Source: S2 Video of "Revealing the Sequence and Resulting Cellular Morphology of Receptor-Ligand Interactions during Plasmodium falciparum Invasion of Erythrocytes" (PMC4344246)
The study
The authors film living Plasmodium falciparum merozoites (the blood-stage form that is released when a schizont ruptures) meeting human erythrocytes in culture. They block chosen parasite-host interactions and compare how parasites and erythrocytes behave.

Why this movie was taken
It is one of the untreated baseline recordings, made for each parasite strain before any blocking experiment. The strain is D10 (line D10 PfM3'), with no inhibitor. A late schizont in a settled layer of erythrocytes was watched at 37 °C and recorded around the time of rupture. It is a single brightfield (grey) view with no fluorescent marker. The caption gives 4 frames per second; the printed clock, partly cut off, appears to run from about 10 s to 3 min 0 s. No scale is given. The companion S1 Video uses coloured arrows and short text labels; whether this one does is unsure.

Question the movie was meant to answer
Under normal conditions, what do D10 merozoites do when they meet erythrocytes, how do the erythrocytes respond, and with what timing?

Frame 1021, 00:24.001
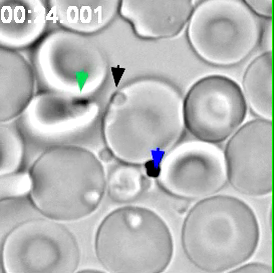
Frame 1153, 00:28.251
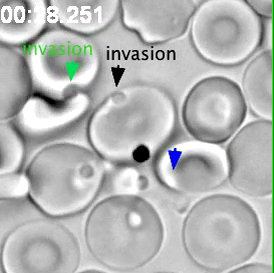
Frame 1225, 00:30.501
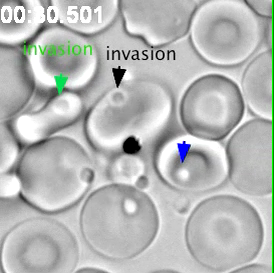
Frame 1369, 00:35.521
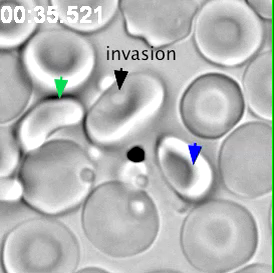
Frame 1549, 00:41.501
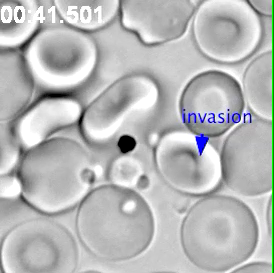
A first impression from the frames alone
A merozoite-sized body travels to the lower-left cell, then stays fixed for about 2.5 min while the cell moves across it. Seen: between about 22.5 and 28 s a ringed body moves from the gap between cells to the lower-left erythrocyte, by roughly half an erythrocyte diameter on the sheets. From about 28 s to 3:00 it stays at nearly the same place in the field. The cell's right edge retreats from it by about 30 s and later covers it again, so the apparent 'inward shift' and 'return to the rim' may be cell motion over a fixed body. Established: apicomplexan zoites can glide on surfaces, and a normal erythrocyte of 7-8 um would put this travel at some tenths of a um per second. Inference: the body is a merozoite that glided briefly, stuck to the glass and arrested, so it is not a silent invader. This extends the overlap evidence back to about 28 s. Passive drift followed by sticking is the main alternative.

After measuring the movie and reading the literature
Stray malaria parasite sticks; a cell slides over
One small body released with malaria parasites wandered about 3 micrometres along the edge of a red cell, then stayed in one spot for about two and a half minutes while that red cell slid sideways across it, so it only looked as though it was inside the cell.

What cannot be tested comes first. This is one brightfield movie with no depth information and no inhibitor, and the supplied frames are about three per second. Whether the body moved by its own motor is therefore open.

After the schizont bursts, merozoites scatter among settled erythrocytes. One unlabelled body, about 1.4 um across, lies in the gap under the upper host until about 24.3 s. Between 25 and 26.3 s a bright, out-of-focus body sits beside a dark pit on the upper rim of the lower-left cell; by 27 s a ringed body is there, and by 29 s it has reached its final place. I infer a single body, but another merozoite on the same cell means a swap is possible. Net travel is about 3.2 um and the path about 7 um, read by eye.

It then stops. From 31 to 180 s it varies by about 0.1 um (422 of 449 frames), while the erythrocyte shifts about 2.2 um at constant width. The kymograph shows the cell's edge crossing a straight, stationary band. A parasite inside the cell should have been carried along. In this one case, the apparent move from rim to interior is the cell sliding over a fixed body, not a silent invasion. Sticking to the dish is the inferred cause.

Gliding on glass is not shown. The body changes focal height, meets the cell rim and turns back. But free drift is not shown either: over 4.7 s haemozoin moved 25 px or more in only 4% of 310 windows, against about 32 px for the body, and it went another way at the time. Pushing by moving cells and motor-driven movement along the erythrocyte both remain possible.

Repeats are few. A second ringed body in this field is fixed. In S3 one body drops into focus and stays in a cell-free gap for about 45 s. In S8, under cytochalasin D, a body stays put, but the cell it touches hardly moves, so this says nothing firm about the dish or the motor. S1 and S5 gave no clear case. No other movie shows a cell sliding over such a body.

The source paper's searched text (25, 32), Figs 1-4 and 6, and S1 and S2 Tables (33-35, 38, 40-42) do not report this. Its tables make non-invaders ordinary: a median of 37.5% of D10 contacts invade. A review reports merozoite gliding on substrates; the primary paper could not be opened. What remains is a caution: in this movie, a ringed disc within a cell's outline was not proof of invasion.

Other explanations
1) Silent invader inside the cell, ~5%. For: ringed disc inside the outline for nearly 2 min, like invaded merozoites in S3. Against: cell moved 22 px, body ~2 px the other way; cell edge crossed it.
2) Gliding on glass, then arrest (first reader), ~17%. For: net travel exceeds 96% of haemozoin windows; P. falciparum merozoite gliding at 0.6 um/s is reported (review). Against: focal height changes mid-path, contact at the cell rim, reversed heading, steps near 3 um/s.
3) Motor-driven along the erythrocyte, ~38%. For: dark pit and rim distortion at 25.0-25.7 s; travel above haemozoin drift and not in its direction. Against: no inhibitor test; another merozoite on the same cell could cause part of it.
4) Passive carriage and settling, ~45%. For: neighbouring cells and the host move at the same time (host left edge 35 to 27 px at 24.3-29 s); focal change as in S3. Against: haemozoin net travel is smaller and in a different direction, though haemozoin is a different, confined particle.
5) Repeated frames, registration or display artefact, <1%: neighbouring cells move in the same frames and reference debris is steady.

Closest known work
PMC13212327 (opened, passages) is the nearest paper opened: review of P. falciparum merozoite gliding, 0.6 um/s for 43 s, substrate dependent. Same: merozoite movement and substrate contact. Different: here a ~5 s, out-of-plane, cell-associated path and then arrest. Primary source PMC8651183 (Yahata 2021) not openable. PMC4344246 (source, opened): non-invading contacts and detachment, no dish adhesion. PMC3323635 (abstract only): Babesia bovis merozoite gliding. PMC6148197 (abstract only): Babesia divergens merozoites moving on and deforming cells. Left as new: only this one case of a cell sliding over a stuck body and looking like an invasion.

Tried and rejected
Synthetic-disc tracker with a moving window jumped to other objects; replaced by a fixed-window average template, which searches only +-8 px and so cannot report larger moves; the kymograph is the independent check. Host right edge is noisy at 38-60 s. My earlier claim that haemozoin covers comparable distances is withdrawn: it does not. My earlier claim that S8 shows motor-independent sticking to the dish is withdrawn: the body abuts a cell whose median shift is only ~2 px, with template correlation 0.63-0.74 and outliers to 20 px, so dish and cell attachment cannot be separated. Start of travel at 22.5 s rejected; the body is in the gap to ~24.3 s.

